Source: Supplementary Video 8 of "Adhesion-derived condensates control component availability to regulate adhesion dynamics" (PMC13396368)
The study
The authors examine how tensin 1 (TNS1), an adaptor protein linking integrins to the actin cytoskeleton, is distributed in cells, and what controls this. They use human osteosarcoma U2OS cells with doxycycline-inducible GFP-TNS1. The protein can be found at focal adhesions, spread through the cytoplasm, and in rounded bodies the authors call condensates.

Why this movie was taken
To test whether cell stress affects GFP-TNS1. The cells are treated with sodium arsenite, an inducer of oxidative stress; a separate movie shows untreated control cells. Single panel, live fluorescence microscopy, one channel: GFP-TNS1, apparently shown in a false-colour intensity scale (dark blue low, through purple and red, to white high; the scale is inferred from the frames). There is no separate marker for nuclei, membrane or actin. One frame per minute for 60 min (61 frames); the printed clock reads hours:minutes, 00:00 to 01:00. The exact moment of arsenite addition relative to the first frame and the dose are not stated. Scale bar 20 µm.

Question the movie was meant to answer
Does the distribution of GFP-TNS1 within the cell change during arsenite treatment, and if so how, where and when?

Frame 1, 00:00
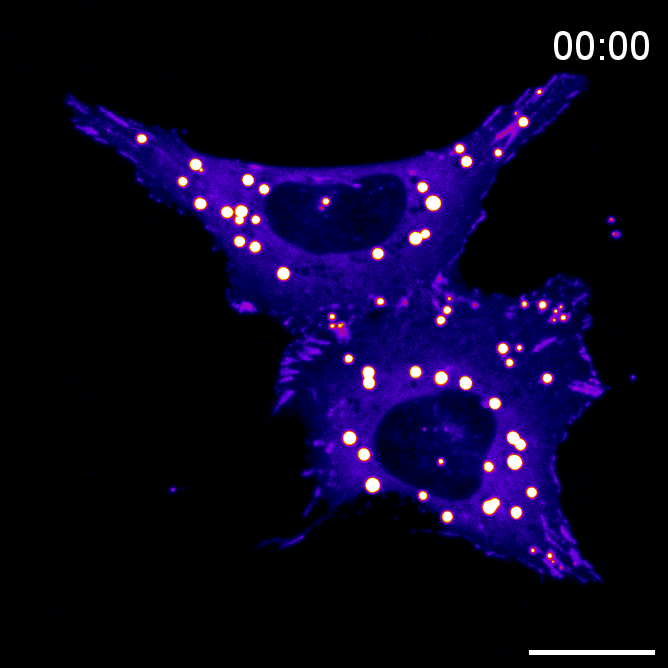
Two neighbouring U2OS cells are sharing out one protein, GFP-TNS1, among three pools: adhesions, soluble cytoplasm and condensates. Tensin 1 is known from other work to bind the tails of β-integrins and also actin, so it helps couple the extracellular matrix to the contractile cytoskeleton. Here it marks elongated focal adhesions, aligned along the pulled-out arms of the upper cell and fanned along the spread edges of the lower one, which suggests both cells are attached and under tension. A diffuse pool fills the cytoplasm but is largely kept out of both nuclei and of small vesicle-like compartments.

Dozens of condensates hold the protein at far higher concentration. Their round outlines fit liquid-like bodies shaped by surface tension, though shape alone does not prove it. The largest lie in the thick cytoplasm around the nuclei, while many small ones sit among peripheral adhesions. Touching pairs could be fusing or simply overlapping, and the few spots within the nuclear outlines may lie above or below the nuclei. The condensate cores are saturated in this display, so their loss or gain of protein will show better in size than brightness.

Arsenite causes oxidative stress and, in many cells, alters kinase signalling and assembles stress granules. The test is whether it shifts TNS1 between these pools. Arsenite may already be present, so this frame is not necessarily an unstressed baseline.

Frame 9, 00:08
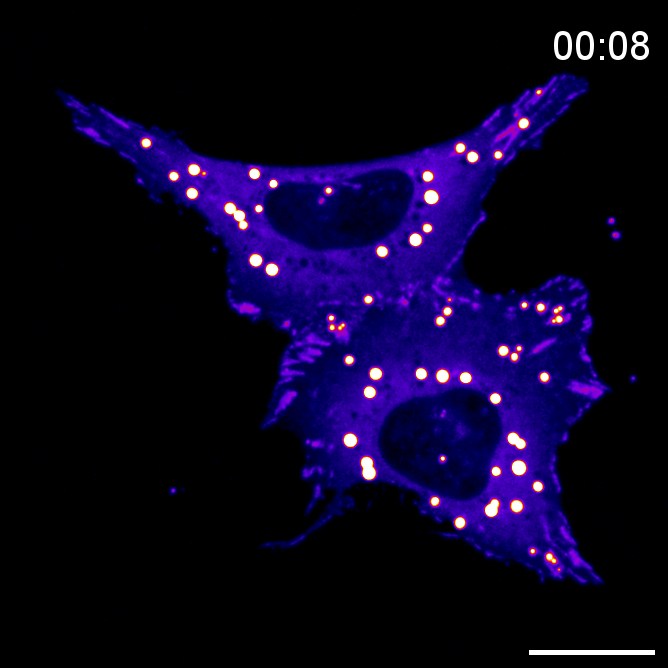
Eight minutes in, both cells still keep tensin 1 in the same three pools. Condensates have not dissolved in bulk, so any arsenite effect on them is not yet visible.

The condensates do move and interact. In the upper cell, two neighbours below and to the left of the nucleus are replaced between 00:01 and 00:03 by one larger body, probably by fusion, as expected for a liquid-like material. Contact alone is not enough: a touching pair beside the lower nucleus separates by 00:07, while another pair to its lower left comes together without merging. Some pairs may therefore lie at different heights or fuse slowly. Condensates around the nuclei wander by micrometres, whereas the small ones among peripheral adhesions barely move, perhaps hemmed in by thin, actin-rich cytoplasm or tethered there.

Adhesions also persist. The upper cell's left arm and the lower cell's left edge extend slightly, and an adhesion at that edge enlarges, so the cells are still actively spreading locally.

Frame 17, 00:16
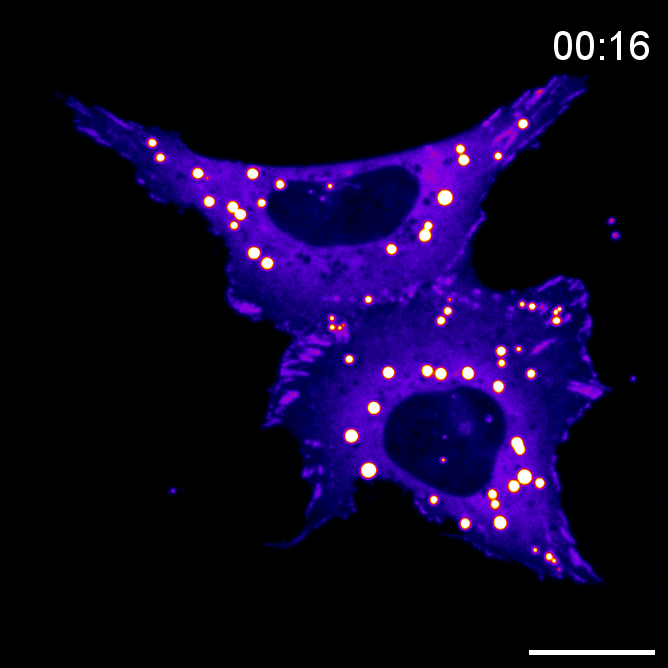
Tensin 1 may be starting to shift from condensates into the soluble pool. From about 00:12 the cytoplasm brightens in both cells, most clearly to the right of each nucleus, while the nuclei stay dark. Several small peripheral condensates shrink or dim, notably the one near the tip of the upper cell's right arm. Cell-free specks keep their brightness, which argues against a simple illumination change, but local cell thickening or a focus shift could contribute. Arsenite may be weakening the interactions that hold condensates together; two cells in one movie cannot establish that.

Adhesions respond differently from place to place. Those in the upper cell's left arm start to weaken, those in its right arm hold near their starting strength, and the lower cell's left fan strengthens until about 00:12.

Larger condensates are still liquid-like. The pair at the lower left of the lower nucleus, touching but separate earlier, becomes one round body between 00:12 and 00:13. Two bodies right of the upper nucleus approach, touch and merge by 00:13. Fusion therefore explains part of the falling count, and loss of number alone is not dissolution.

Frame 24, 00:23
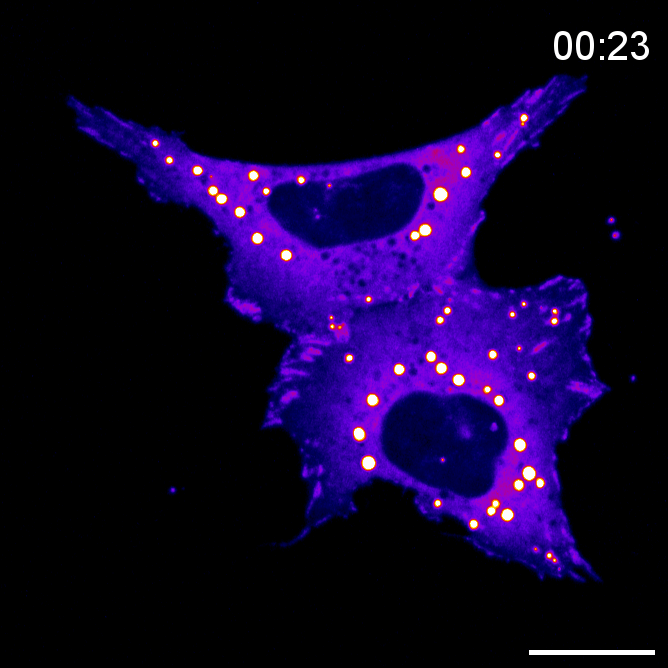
Tensin 1 now appears to be moving steadily from condensates into the soluble pool. The cytoplasm brightens gradually in both cells, most beside the nuclei but also in thinner regions, while total condensate area falls by about a fifth from 00:16. Many condensates shrink without touching a neighbour, including those in the upper cell's arms and near the lower cell's upper right edge. Fusion cannot explain isolated bodies getting smaller, new synthesis would not shrink them, and cell-free specks stay roughly steady, so partial dissolution fits best. Small bodies fade first, as expected from their high surface-to-volume ratio. Arsenite signalling may be weakening the bonds between tensin molecules, but the movie does not show the mechanism.

The large condensates remain liquid-like: the pair right of the upper nucleus fuses by 00:18, and an elongated body right of the lower nucleus rounds up. Several also drift toward the nuclei.

Adhesions respond less uniformly. Those in the upper cell's left arm have lost about half their signal and its tip retracts slightly, whereas the right arm changes little and the lower cell's left fan is only slightly past its peak.

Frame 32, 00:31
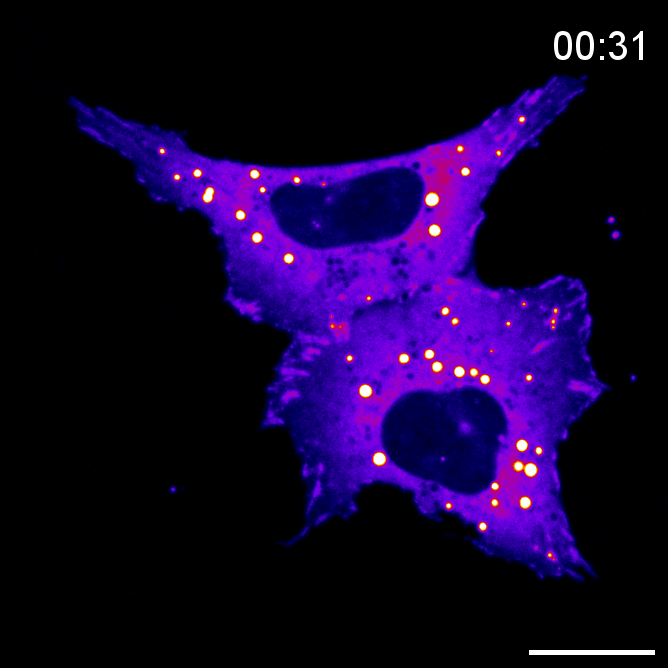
Tensin 1 keeps leaving condensates for the soluble pool while the larger bodies continue to fuse. In both cells the cytoplasm brightens further, most strongly to the right of the upper nucleus and lower right of the lower one, and the nuclei still exclude it. Total condensate area falls by about another quarter. Isolated small condensates keep shrinking, including those in the upper cell's right arm and the upper right of the lower cell, and isolated large ones shrink more slowly. Dissolution is gradual: most large bodies remain.

Fusion is fast. Two large condensates left of the lower nucleus join by 00:24 and are round by 00:26; a pair at the lower right of the upper nucleus becomes one body by 00:26. Arsenite has therefore not obviously hardened them. Yet a small body stays against a larger one right of the lower nucleus for several minutes, then separates.

Condensates in the upper cell's left arm drift inward, perhaps carried by actin flow. Adhesions are losing tensin 1 too, but unevenly: the left arm stays at about half its starting signal, the lower cell's right side weakens, and its left fan has slipped only slightly from its peak.

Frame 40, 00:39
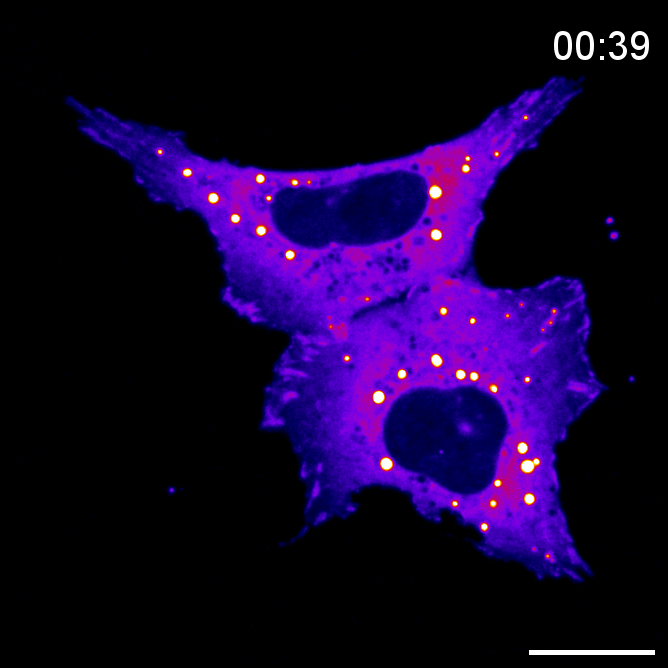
Condensates of all sizes keep losing tensin 1 to the soluble pool. Isolated large bodies beside the lower nucleus continue the slow shrinkage already under way, one at its lower right going from about 2.15 µm across at 00:16 to 1.85 µm now, while the small ones in the upper cell's right arm and the lower cell's upper right shrink further. The cytoplasm brightens around both nuclei, now also to the left of the lower one, but more slowly and close to levelling off. Both nuclei still exclude the protein.

Fusion continues alongside. The touching pair left of the upper nucleus is round by 00:32, two bodies in the left arm merge by 00:38, and pairs above and right of the lower nucleus join by 00:39. The merged body on the right is hardly bigger than its larger parent, as expected if protein is escaping, though apparent size is only a rough guide to volume. Another pair above the lower nucleus touches around 00:34 and separates again.

The lower cell's left fan is now clearly weakening as well, down by about a third from its peak, so adhesions also give up tensin 1, later there than in the upper cell's left arm. The gap between the cells becomes more distinct, perhaps through slight retraction.

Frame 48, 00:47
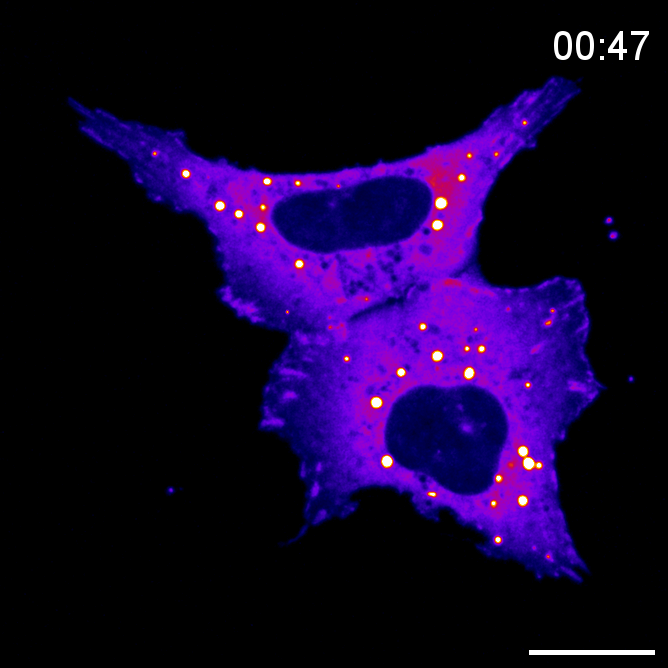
Condensates keep giving up tensin 1, with small bodies still leading, but the release is slowing. In the upper cell, those in both arms and along the top of the nucleus shrink without merging, and several in the lower cell's upper right fade to faint traces. Coarsening, in which small droplets feed large ones through the cytoplasm, would also shrink small bodies first. It fits poorly as the main process, however, because isolated large condensates beside the lower nucleus shrink too. The soluble pool has reached a plateau: mean cytoplasmic brightness no longer rises, although slight bleaching could hide a small gain.

The remaining bodies still behave as liquids: a pair above the lower nucleus touches around 00:44 and is one nearly rounded body by 00:47. Two large condensates right of the upper nucleus draw close by about 00:43 but remain separate. Small bodies above the lower nucleus shift by several micrometres, so their new positions need not mean new condensates.

Adhesions at the lower cell's left edge become fewer and shorter and have lost nearly half their peak signal, while those in both of the upper cell's arms weaken further. The loss of tensin 1 therefore affects adhesions as well as condensates.

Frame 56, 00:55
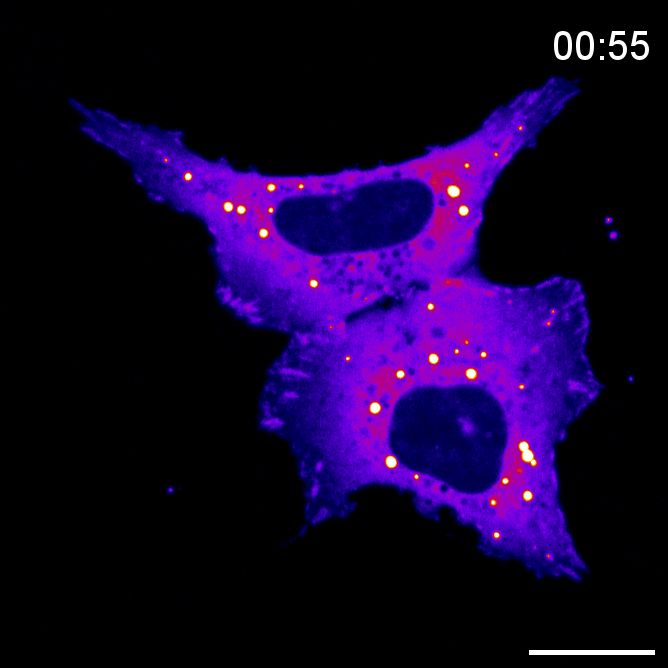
Tensin 1 continues to leave condensates slowly, and the large bodies are clearly not gone after nearly an hour. The clearest losses are again small, isolated ones: the one in the upper cell's left arm fades as it drifts inward, and the body beneath the lower nucleus shrinks. Total condensate area falls by less than a tenth, and large bodies change little. The soluble pool stays on its plateau overall; small local gains, as at the upper left of the lower nucleus, are offset by dimming to the right of the upper nucleus and at the lower right of the lower one.

The surviving condensates can still fuse. A small body right of the upper nucleus reaches its larger neighbour by about 00:50 and stays distinct until 00:54, then becomes part of one slightly elongated body by 00:55. In contrast, the cluster right of the lower nucleus stays in contact without merging. Height differences, slow fusion or local stiffening could explain that.

One condensate below the upper nucleus moves in two steps of about 3 µm, along the nucleus between 00:48 and 00:49 and then away from it after 00:52, probably carried by cytoplasmic movement. The gap between the cells opens a little. The lower cell's left adhesions remain weakened but change little in this interval.

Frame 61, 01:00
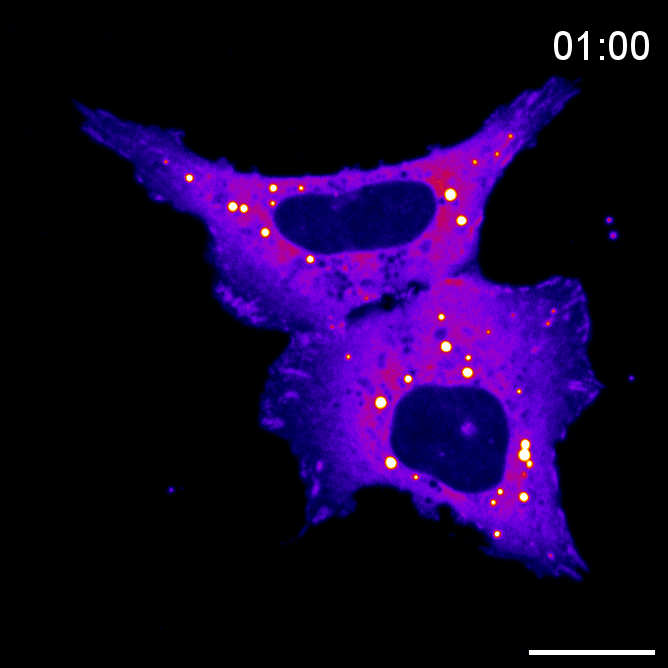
The cells end the hour with tensin 1 partly moved from condensates into the soluble pool, rather than fully dispersed. Little more is lost in these five minutes: most large bodies hold their size, small ones persist in the upper cell's right arm, and overall cytoplasmic brightness is flat apart from a local patch at the lower left of the upper nucleus.

The condensates are still liquid-like. The elongated body right of the upper nucleus rounds up, supporting the fusion inferred earlier. Above the lower nucleus, a small condensate touches a large one by 00:58 and is gone as a separate body by 01:00, probably absorbed. The cluster right of that nucleus still does not merge. The body below the upper nucleus moves about 4 µm back to the nuclear edge by 00:58, then stops.

The lower cell's left adhesions are now reduced to a few short plaques with less than half their peak signal, and the upper cell's left arm keeps under a third of its starting signal. Adhesions have therefore lost tensin 1 as well, though the movie cannot tell whether they disassemble or only release this protein. Arsenite may drive both losses through altered signalling. The separate untreated movie supports a treatment effect: its one cell keeps its condensate area and its main adhesions while its cytoplasm dims.

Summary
Tensin 1 is distributed among focal adhesions, a soluble cytoplasmic pool and liquid-like condensates, and over the hour it moves from both condensates and adhesions into the soluble pool. At 00:00 both cells hold dozens of condensates, strong adhesions and dim cytoplasm. Cytoplasmic brightening is visible from about 00:12, strong by 00:31, and reaches a plateau by about 00:36–00:39, at roughly one and a half times the starting level. Isolated condensates shrink over the same period and continue more slowly afterwards. Total condensate area falls by about two thirds in an hour. Small and peripheral bodies lose most; several large perinuclear ones shrink but survive at 01:00. The nuclei exclude most of the protein throughout.

Fusion runs alongside dissolution: touching bodies merge and round up within minutes, even near the end, so surviving condensates have not obviously hardened. Fusion lowers their number, but only loss of protein explains isolated bodies shrinking as the cytoplasm brightens. Adhesions fade at different times: the upper cell's left arm from about 00:12, the lower cell's right side during the following ten to twenty minutes, and the upper cell's right arm mostly after 00:40. The lower cell's left fan first strengthens to about 00:12, then loses more than half its peak signal by 01:00. Stress signalling probably weakens the interactions holding condensates together, but no signal was imaged.

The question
Yes, the distribution changes: GFP-TNS1 shifts from condensates to the cytoplasm in both cells, and adhesions weaken too. The shift starts around 00:12–00:16, is fastest until about 00:31 and slows after 00:39. Condensate loss is greatest in the arms and periphery; cytoplasmic gain is strongest around the nuclei, where the cells are probably thickest. Comparing 00:00, 00:31 and 01:00 shows this best. Dissolution is incomplete.

The movie answers the descriptive question clearly, but the causal one only partly. It shows two cells, saturated condensate cores and an unknown addition time. The separate untreated movie helps: its single cell keeps its condensate area over the hour while its cytoplasm dims by about a fifth, probably through bleaching, so imaging alone does not dissolve condensates. In the movie of a cell pre-treated with inhibitors before arsenite, condensate area falls only about an eighth, which suggests that a signal lies between arsenite and dissolution, although the inhibitors are not named here. More cells and unsaturated quantification are still needed.

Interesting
1. The cytoplasm brightens while condensates survive. In single-component phase separation, the soluble concentration beside droplets stays near a fixed threshold, though multicomponent condensates need not obey this (PMC8289413). Arsenite may raise that threshold, perhaps through phosphorylation; tensin 1 phase separation is reported to be regulated by serine/threonine phosphorylation (preprint cited in PMC12637021). The brightening is fairly certain, the explanation tentative. Calibrated, unsaturated imaging with kinase inhibitors or phosphosite mutants could test it.

2. Adhesions lose tensin 1 at different times: the upper cell's left arm early, the lower cell's left fan only after it has grown. Local tension or integrin engagement may delay the loss there. I am fairly sure of the order in these cells, but two cells could simply vary. Paxillin co-imaging would separate tensin 1 loss from adhesion disassembly; traction microscopy would test tension.

3. Tensin-free, vesicle-like compartments become more conspicuous beneath the upper nucleus by 00:31 and above the lower one by 01:00. They could be swelling endosomes, lysosomes or lipid droplets under stress. My confidence is low, because brighter cytoplasm improves their contrast and their number shows no lasting rise once contrast is taken into account. Organelle markers, with and without arsenite, would test this.

